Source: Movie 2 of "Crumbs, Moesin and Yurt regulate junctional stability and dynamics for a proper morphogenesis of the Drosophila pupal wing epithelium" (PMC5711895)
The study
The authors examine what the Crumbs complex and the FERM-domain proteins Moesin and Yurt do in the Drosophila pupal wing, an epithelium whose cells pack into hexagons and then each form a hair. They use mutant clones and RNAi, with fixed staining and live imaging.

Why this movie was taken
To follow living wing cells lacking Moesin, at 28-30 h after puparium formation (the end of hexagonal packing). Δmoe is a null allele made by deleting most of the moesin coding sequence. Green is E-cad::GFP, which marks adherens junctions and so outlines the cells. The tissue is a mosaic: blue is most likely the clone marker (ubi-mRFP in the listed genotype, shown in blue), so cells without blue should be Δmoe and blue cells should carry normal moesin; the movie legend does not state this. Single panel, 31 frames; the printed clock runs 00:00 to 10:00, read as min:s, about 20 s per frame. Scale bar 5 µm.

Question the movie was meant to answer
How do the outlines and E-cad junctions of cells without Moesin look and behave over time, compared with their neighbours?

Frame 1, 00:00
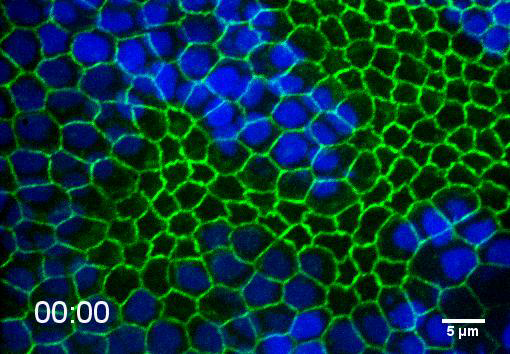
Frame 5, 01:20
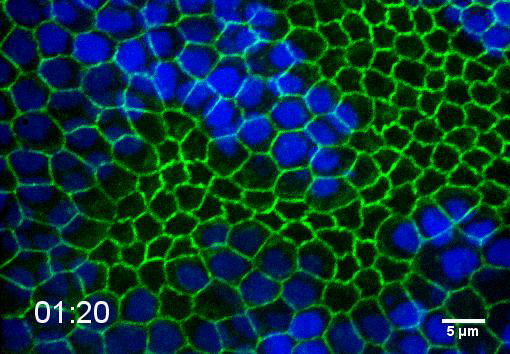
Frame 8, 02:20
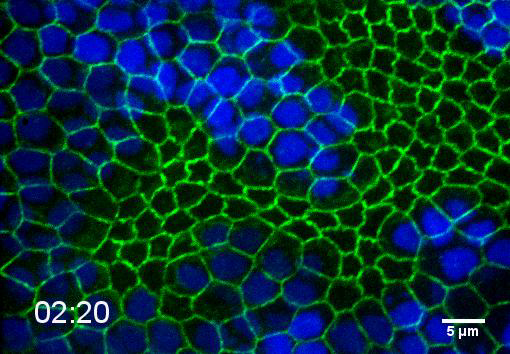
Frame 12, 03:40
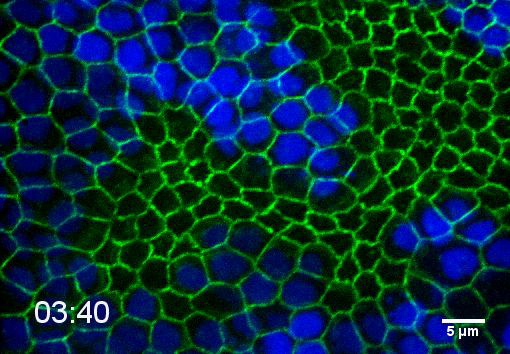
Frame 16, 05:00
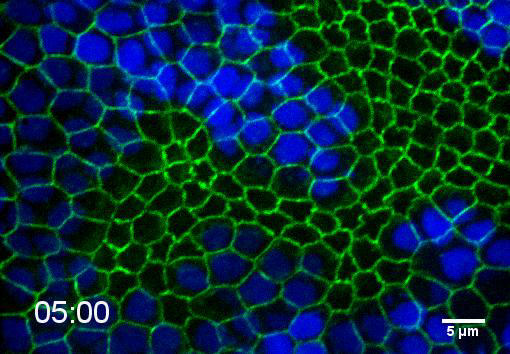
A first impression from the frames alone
Moesin on one side of a junction may be enough to keep it smooth. Frames show that mutant-mutant borders kink and zigzag, while mixed borders stay mostly smooth arcs and look nearer in thickness and E-cad level to marked-marked borders. If junction shape depended on each cell's own cortex, a mixed border should be partly crooked. One normal cortex may therefore set border stiffness or tension (inference). Alternatively, the pressure difference that bows these borders simply stretches out the kinks. The notes treat the arcs as evidence of pressure and do not ask whether the smoothing is a one-sided rescue.

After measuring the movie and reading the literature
One Moesin-bearing side only partly smooths cell borders
In one living fly wing, borders between a normal cell and a presumed Moesin-lacking cell were on average about halfway in roughness between normal and mutant borders, with short ones nearly as kinked as mutant borders and the longest ones as smooth as normal.

What came out against the claim comes first. The first reader proposed that Moesin on one side of a junction is enough to keep it smooth. Of 72 mixed borders, 35 are nearer the normal mean and 37 nearer the mutant mean. The decisive tests, ablating borders and restoring Moesin in single cells, cannot be done on a movie, and the one other movie has no Moesin clones.

The tissue is a mosaic of large marked cells and small unmarked, presumed Δmoe, cells. I segmented all frames, tracked cells and traced borders. The marker separates cells cleanly. With mean curvature removed, roughness is 0.076 px for marked-marked, 0.106 for mixed and 0.133 for mutant-mutant borders. Mixed borders sit 0.54 of the way to mutant, [0.40,0.70] when spatial blocks are resampled. Mixed sides are smoother than mutant sides in 35 of 41 mutant cells, but rougher than marked sides in 34 of 37 marked cells; length adjustment leaves 32 and 33. Frame-to-frame covariance keeps the same order. The method scores wiggly crbRNAi borders above wild type.

The average hides a gradient. Short mixed borders (10-14 px) are almost mutant-like, 0.133 v 0.139, while the seven longest equal marked ones, 0.067 v 0.065. Those long arcs probably gave the impression of full smoothing. E-cad level is nearer normal, as claimed; thickness is not.

Two accounts remain, about 40% each. Both cortices may contribute: a mixed-border effect survives adjustment for length, curvature and cell areas, but the length gradient and the lack of extra smoothing by brighter neighbours count against a simple sum. Or expansion of large neighbours stretches some borders: the length gradient fits, but more bowed borders are rougher, not smoother. Outlines cannot separate them. Cause, tension and Moesin dose are untested.

The source paper reports constriction, milder at clone borders, a related effect of neighbours on mutant cells. Fig. 5 and Fig. S5 show the clones; S5c-d displays the kinks without comment; S3 and S4 add nothing on border shape. The nearest other paper, on ZO-1 knockout mosaics, describes myosin-dependent bowing at mixed borders and a zigzag index. What is new is only a measured, intermediate and length-dependent roughness of mixed borders, in one field of one wing, with sub-pixel differences.

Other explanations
1) Geometry/stretch: the size or pressure mismatch lengthens some mixed borders and pulls out kinks. For: roughness falls with length in MU (rho -0.62; -0.38 with curvature held) and the 7 longest match MM. Against: length-adjusted class differences remain (0.084/0.106/0.125); more bowed MU are rougher (0.083/0.108/0.128 by tertile; partial rho +0.46 given length), although kinks contaminate the curvature value. About 40%, not separable from the best explanation with outlines only.
2) One-sided full rescue (first reader). For: E-cad level; the 7 longest arcs; 35 of 72 nearer MM. Against: rougher than MM in 34 of 37 marked cells, and at every length up to 24 px. About 8%.
3) Marker misassignment (rim nuclei sit off-centre) mixing MM and UU into MU. Against: two-state marker, thresholds change little, broad one-humped deciles (.066,.083,.105,.129,.143). About 7%.
4) Blur, noise or vertex contamination of short borders. For: short MM are also rougher (0.096 at 10-14 px). Against: same class order in the frame-to-frame covariance; FWHM equal for MU and UU. About 5%.

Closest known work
Nearest: PMC4144852 (opened, passages): ZO-1 knockout MDCK; zigzag index, and myosin-dependent convex curves at control/knockout borders. Same: border shape where unlike cells meet. Differs: loss straightens, and in the passages read the mixed border is described for bowing, not scored for zigzag.
PMC5711895 (source, opened): same clones; border cells constrict less; junctions not classed by genotype or scored for roughness.
PMC10202830 (opened, passages): cingulin/paracingulin loss lowers tortuosity in clonal lines; no mixed-border tortuosity in the passages read.
PMC12346661 (opened, passages): NM2B knockout softens the cortex without changing tortuosity, a caution against reading roughness as stiffness.
Left as new: a measured roughness for mixed Moesin borders, on average intermediate and length-dependent. Ten searches found none.

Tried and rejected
Whole-border residuals: grow with length, replaced by fixed 12-px windows. Simulated smooth-line floor: noise too strong, no absolute floor claimed. Bleaching, marker threshold, spatial blocks and length adjustment do not move the mean position off about half. Mutant-cell area: no trend (rho -0.03). Marker dose: brighter neighbours slightly rougher, against a Moesin-dose reading. Strong bowing as the cause of smoothness: trend runs the other way. A fixed halfway value at all lengths: rejected by the length bins.

